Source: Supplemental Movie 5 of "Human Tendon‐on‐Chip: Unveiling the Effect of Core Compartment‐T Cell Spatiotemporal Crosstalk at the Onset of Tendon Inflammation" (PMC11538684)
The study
The authors build a microfluidic chip with human tendon cells in a hydrogel with aligned magnetic microfibres (core compartment) beside a channel lined with EA.hy926 endothelial cells. They put Jurkat T cells into this channel and test how they respond with or without prior IL-1β treatment of the core.

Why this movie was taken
It appears to belong to the set following T cell position and activity over time. The three conditions are non-activated T cells, CD3/CD28-activated T cells, and activated T cells with an IL-1β-treated core; which one this is is not stated (by order, possibly activated T cells, untreated core). Green: T cells (tGFP line; a figure legend says green cell tracker). Coloured lines and circles are tracking overlays; whole tracks are drawn in both the first and last frames, and colour seems to run from blue (early) to red (late), though no key is given. Widefield fluorescence; the methods give one image per 15 min for 24 h, but the file has 173 frames, so timing is uncertain. No scale bar; compartments and orientation unlabelled.

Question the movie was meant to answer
How do individual T cells move within the chip over time, how far, and in which directions?

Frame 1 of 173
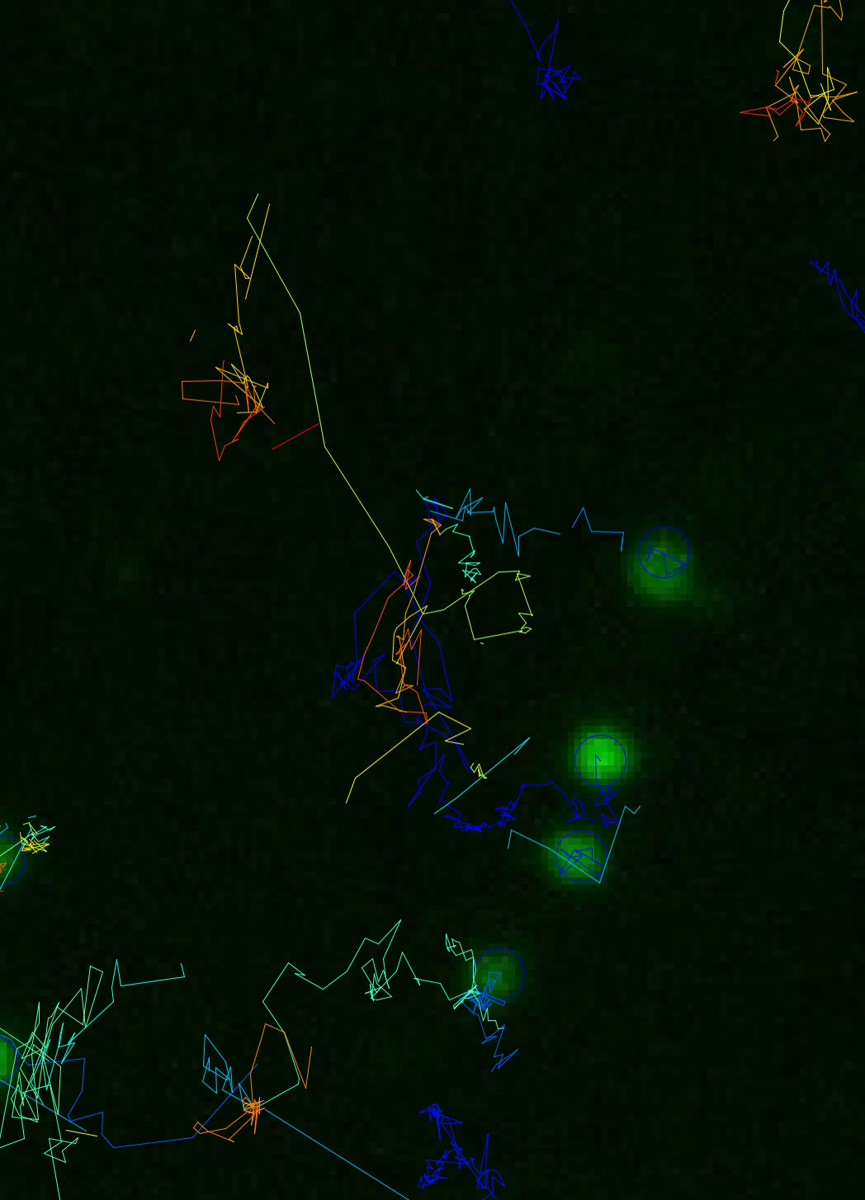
The system is a simplified human tendon meeting circulating immune cells: tendon cells lie among aligned fibres in a hydrogel core, beside a channel lined with endothelial cells that stands in for a vessel. Only the labelled Jurkat T cells are visible here, so their position relative to the endothelium or core cannot be read. In tissues generally, T cells arrest on endothelium through integrins binding ligands such as ICAM-1, then crawl by actin-driven protrusion and myosin contraction, guided by chemokines. CD3/CD28 stimulation mimics antigen recognition with co-stimulation and can strengthen integrin adhesion; IL-1β would make the core inflamed. The experiment asks whether such cues change how far T cells travel and whether they move in a preferred direction.

At the start, the T cells are sparse: four separate, rounded cells sit in the field and two more are cut off at its edge. None shows a resolvable leading edge or tail, though blur could hide one, and the dimmer cells may lie out of focus or carry less label. The drawn tracks cover the whole recording and so preview later behaviour: tight local tangles joined by longer displacements, suggesting pauses and relocations, with no obvious shared direction. Some long straight steps may instead reflect flow or mistaken linking between cells.

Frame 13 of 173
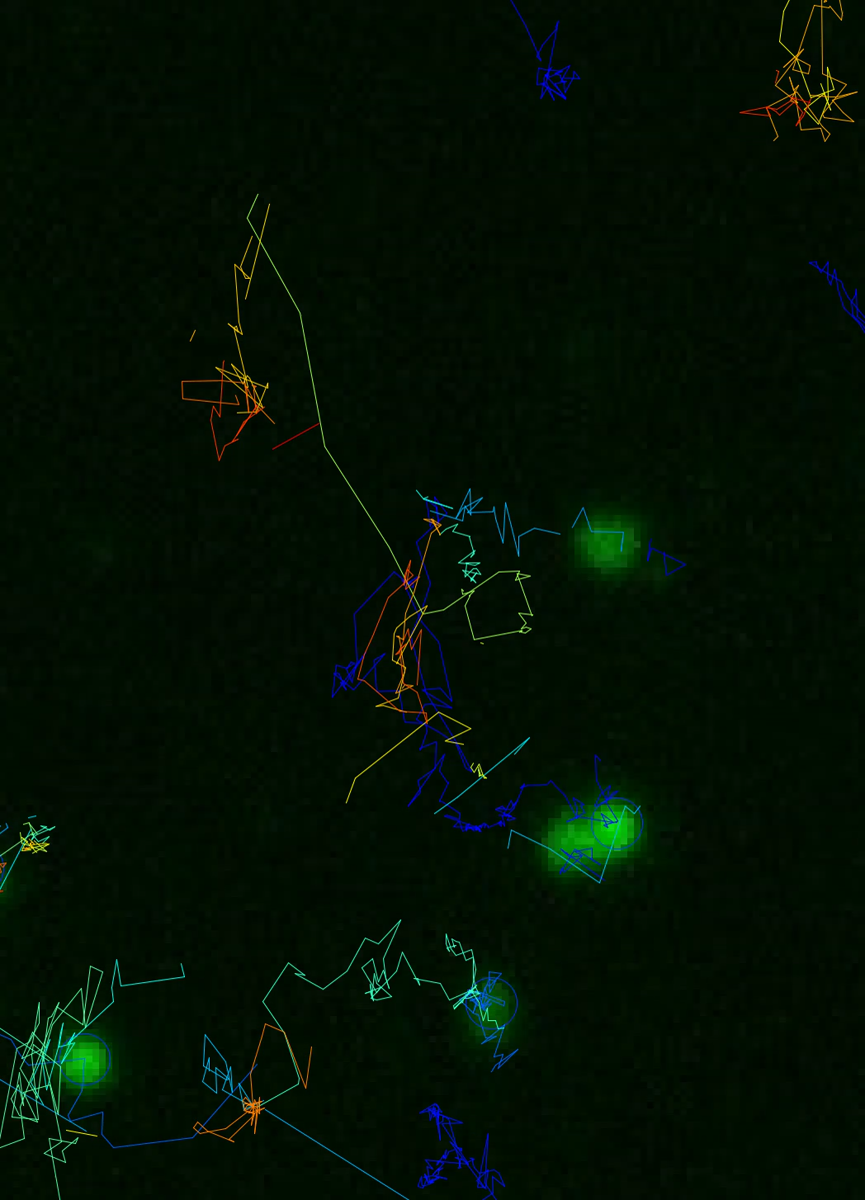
The T cells move individually rather than as a stream. The brighter of the two neighbouring cells closes the gap to the dimmer one by about frame 5, and the two stay touching or overlapping while turning about each other. LFA-1–ICAM-1 binding, which can hold activated Jurkat cells together, could explain this, but so could cells passing at different heights.

The dim cell above them shifts about one cell diameter away from its start, alternating between elongated and rounded. That would fit slow, actomyosin-driven crawling with repeated shape change, although blur hides any leading edge. Another cell enters from the side in the opposite direction, mostly after frame 9, so its movement is uneven. The lowest cell only jitters in place. Such divergent paths argue against uniform flow or stage drift and show no common chemotactic direction yet.

The dim cell briefly receives two tracking circles, then none, so some track breaks come from detection rather than cell behaviour.

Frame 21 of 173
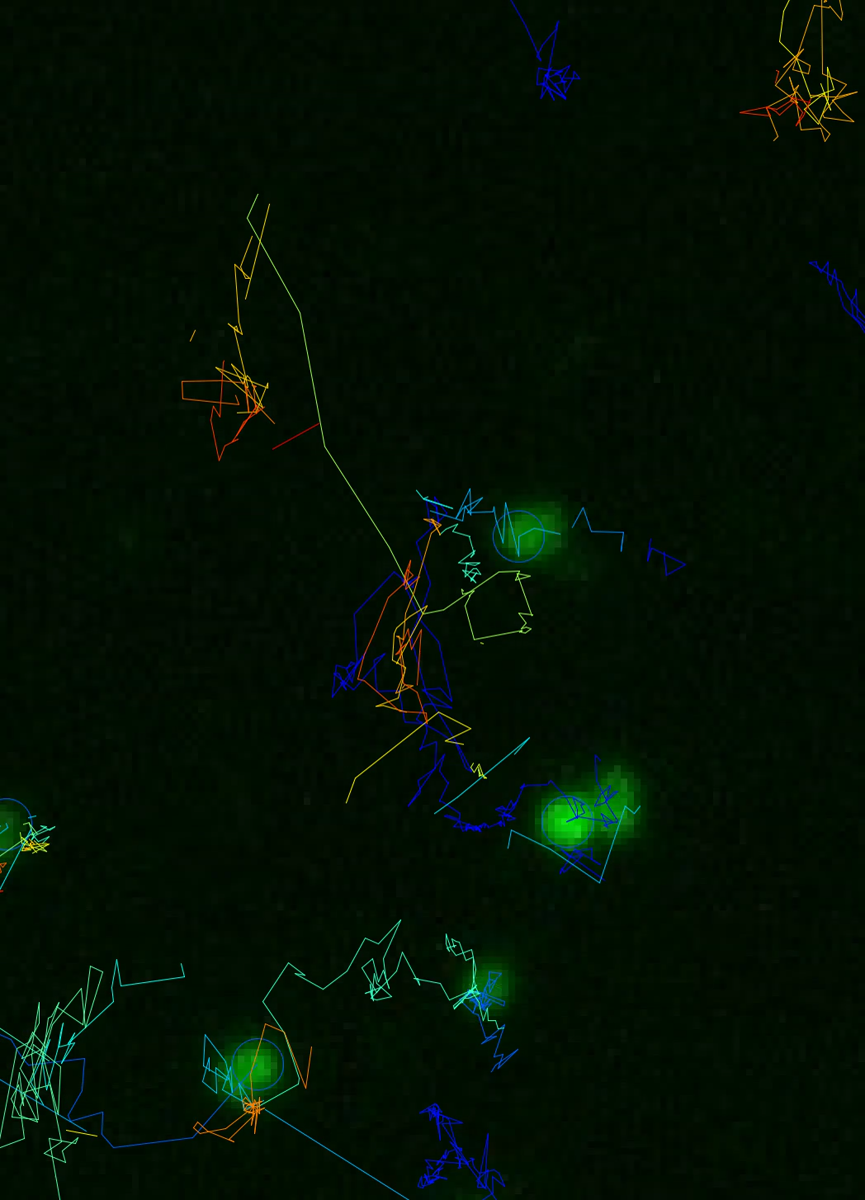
The T cells keep moving independently, and one now shows a clear stop-and-go pattern. The cell that entered from the side turns, lingers from about frame 15 to frame 19, then covers more than three cell diameters in the two steps to frame 21, turning again as it goes. Its neighbours do not share this run, which argues against bulk flow and fits a cell that repolarises its actin and crawls in a new direction, though local detachment and drift remain possible.

The touching pair stays together while the dimmer cell swings about half a turn around the brighter one. Such lasting contact makes adhesion more likely than a chance overlap at different heights, and the bond must be loose enough to pivot.

The dim upper cell advances about one and a half cell diameters in the same direction as before, so its crawling has some persistence. It stretches around frames 16–17, and a faint extension trails it at frame 18, possibly a retracting rear, or a second cell out of focus. The remaining fully visible cell barely moves.

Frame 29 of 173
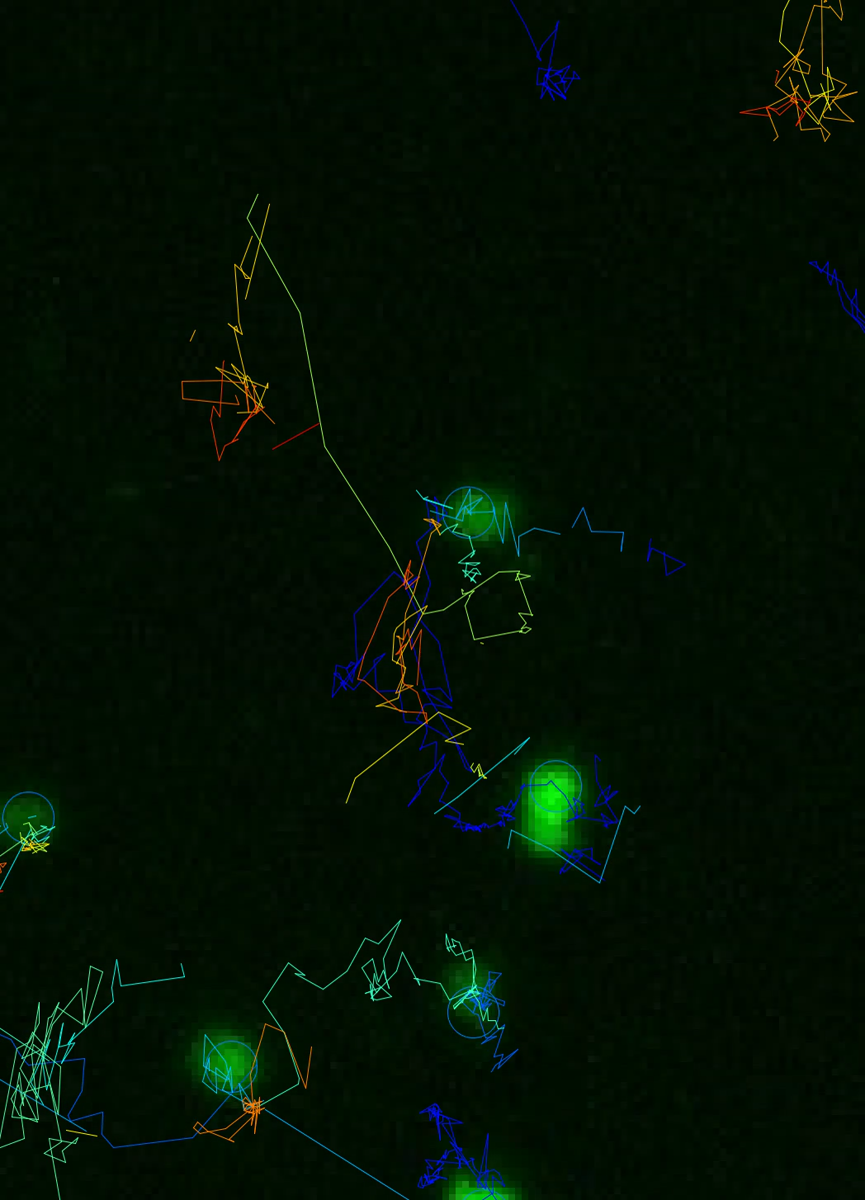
The dimmer cell of the touching pair keeps circling its brighter partner, moving from its upper flank to directly below it while the brighter cell barely shifts. It stretches around frame 22 and again at frame 26, then rounds up between, so it is probably crawling over its partner by repeated actin-driven protrusion rather than just being swung around. By frame 29 the two overlap more closely. Prolonged integrin contact would explain this, but the images cannot show which molecules hold them.

The cell that ran earlier now wanders within about one cell diameter without a lasting direction, which supports the stop-and-go reading. The dim upper cell creeps on by nearly another diameter on its old heading, still the most persistent mover. The lowest tracked cell makes a brief excursion and returns.

Two cells come further into view, from the side and from below. With paths this divergent, there is still no sign of shared flow or a common chemotactic cue.

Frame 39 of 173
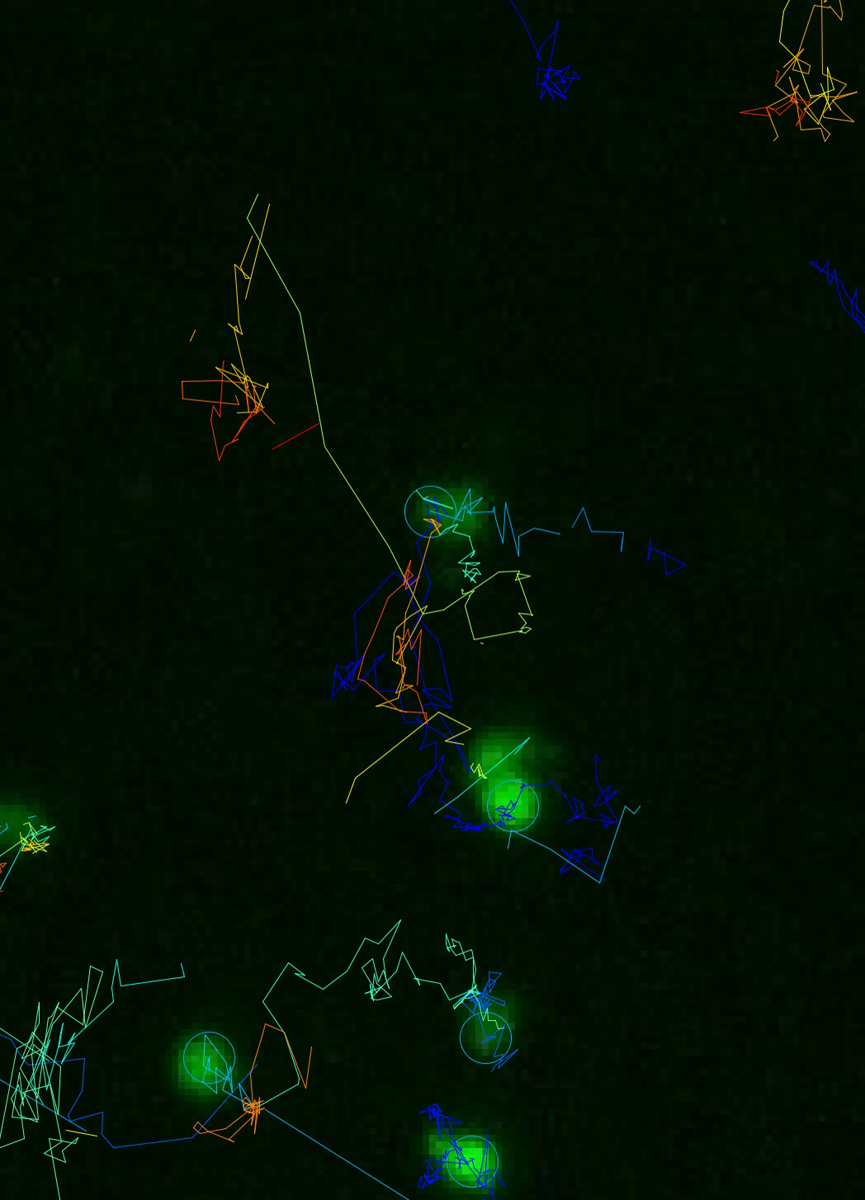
The dimmer cell of the touching pair behaves as an active crawler tethered to its partner. It moves from below the brighter cell to its flank, throws out a long, thin extension pointing away around frame 32, and shortens against its partner by frame 34. It then stretches again from the partner's upper side at frames 36–37 and is compact once more by frame 39. Repeated extension and recoil fits actin-driven protrusion followed by myosin contraction, with adhesion to the partner holding throughout. The brighter cell moves too: it shifts about two-thirds of a diameter by frame 33, toward the side where its partner is reaching out, and about as far again between frames 34 and 36 as the partner swings to its upper side. The first shift is what a pull from the extending partner would produce, though the brighter cell may be crawling itself.

The dim upper cell keeps changing shape but gains little ground, so its earlier persistence is fading. The former runner makes a short excursion at frame 32 and returns, still in its local phase. Below, another cell moves fully into view, with a dim bulge beside it by frame 39, either a protrusion or a second cell.

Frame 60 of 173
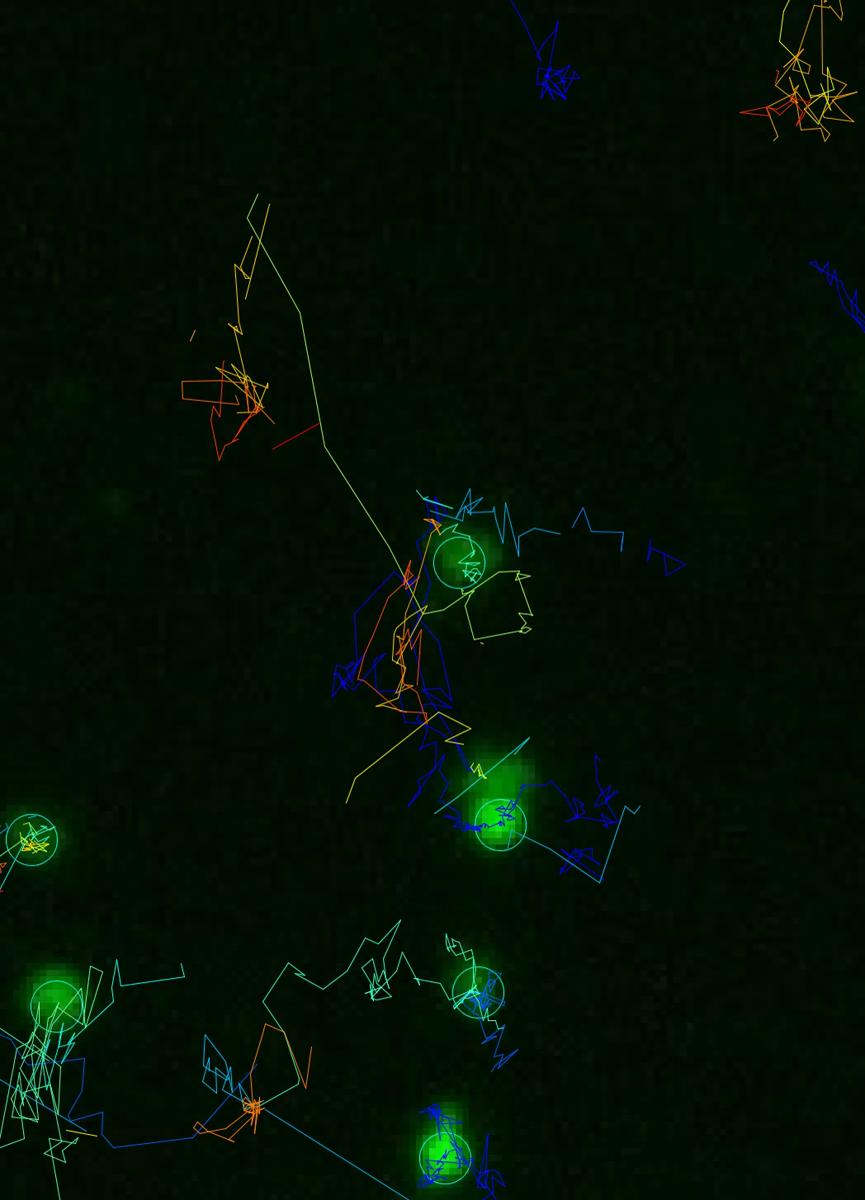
The former runner leaves its local phase and relocates again, so stop-and-go is a repeating behaviour of this cell. It jumps more than two cell diameters in the single step from frame 40 to 41, goes on toward the side where it first entered, and reaches it by about frame 47. It then shuttles back and forth there, at first within about a diameter, and in the last step to frame 60 it swings back about two diameters. This probably reflects repeated loss and rebuilding of actin polarity, though weak attachment and drift could contribute. Its track breaks during the fast step, so its identity is inferred and tracking may miss the longest moves.

The dim upper cell turns almost at right angles and advances about one diameter, mostly after frame 49, ending its old heading. The lower dim cell also drifts out and then reverses past its starting point.

The touching pair has quietened: the dimmer cell stays on one flank instead of circling, and the brighter one moves only about a tenth of a diameter per frame, suggesting a more stable contact. Below, the dim bulge persists beside its bright cell, which favours a second attached cell over a brief protrusion. Frequent reversals still show no shared chemotactic direction.

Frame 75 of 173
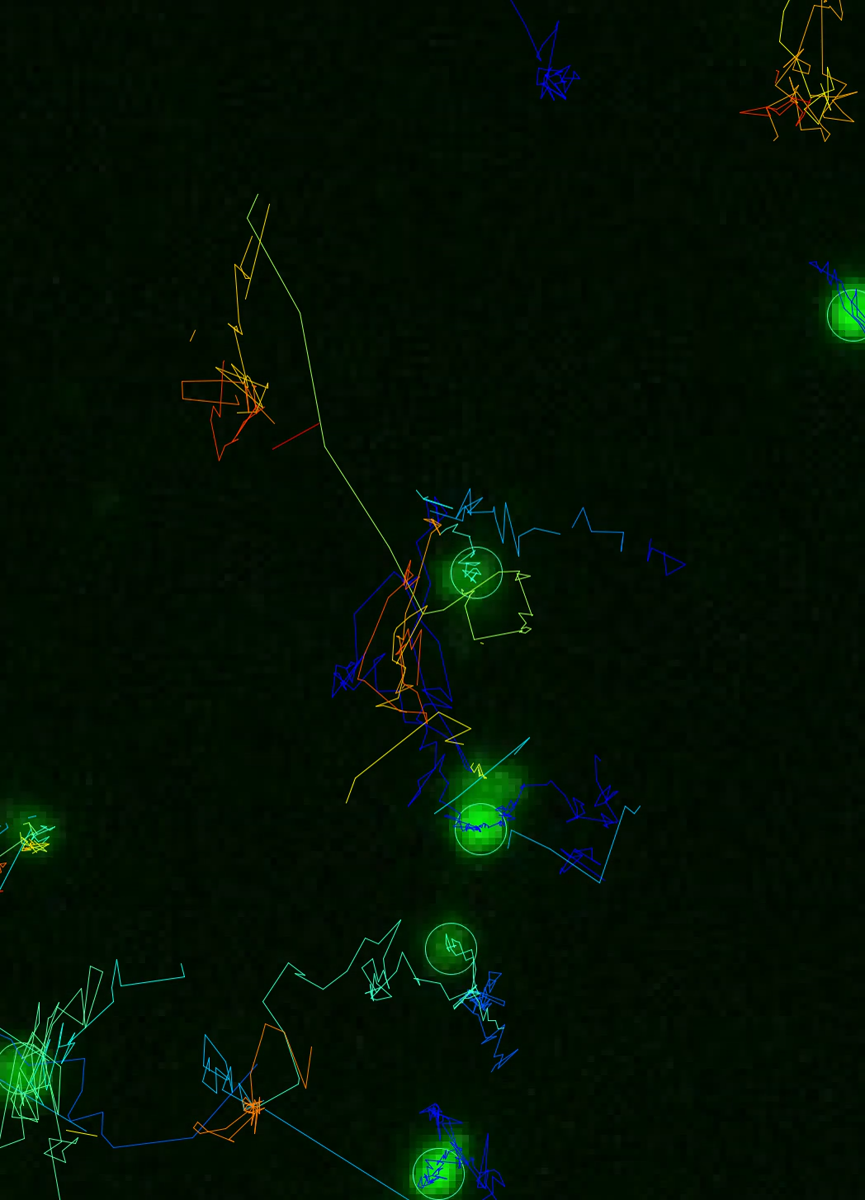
The shuttling T cell, probably the former runner, swings over a longer range but still holds no direction. It moves out about one diameter by frame 63, then reverses and retreats more than two diameters by frame 67. It edges forward again by frame 73, then drops back by frame 75. Repeated reversal along roughly one axis could reflect unstable actin polarity, a confining track or a flexible attachment. Overlapping tracking circles at frame 70 suggest that detection adds some zigzag to its path.

The lower dim cell advances about one diameter by frame 67, then pauses. The dim upper cell becomes more compact but barely relocates. Both paired groups stay attached, and the brighter cell of the upper pair shifts less than half a diameter, so lasting contact still allows small movements.

A bright cell lingers at the field edge from about frame 63 and moves inward by frame 75. Mobility thus varies between cells, with no shared drift or chemotactic heading.

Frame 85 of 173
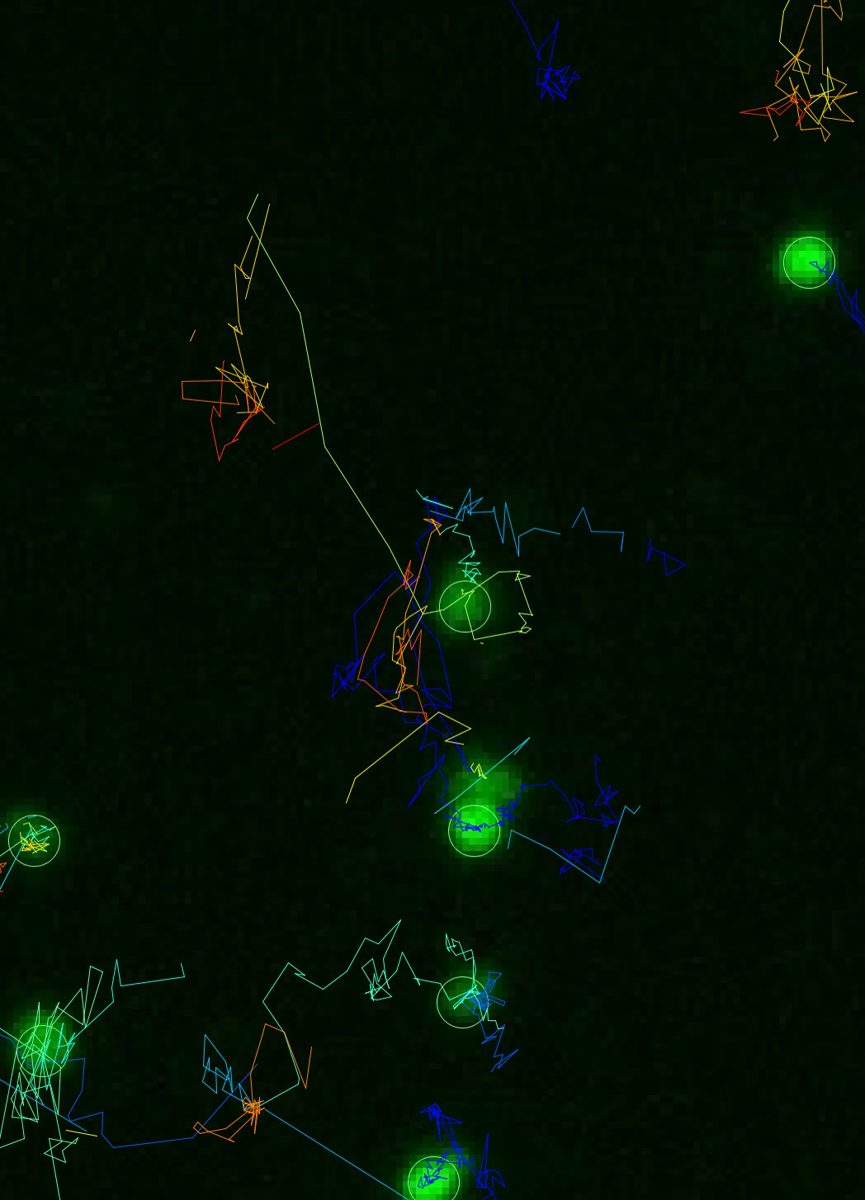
The shuttling T cell keeps spending its motility on back-and-forth travel. It moves out more than one diameter by frame 77, reverses almost three diameters by frame 82, then returns to end near its start at frame 85. Reusing nearly the same axis could mean confinement, perhaps along an unlabelled cell border or fibre, or a flexible attachment; but the cell runs beside the edge of view and is partly cut off at its far turn, which makes its path look straighter than it may be. Repeated front–rear repolarisation in a free crawler therefore remains possible.

The bright edge cell also retreats, slipping partly out of view at frame 80, before moving inward about a diameter beyond its earlier position. The lower dim cell ends its pause and goes back about one diameter, mostly between frames 77 and 80. The dim upper cell creeps steadily toward the touching pair by less than a diameter, too short a path to show attraction.

Both pairs hold their positions, supporting stable contact. Long paths with little net gain still look like local exploration rather than chemotaxis.

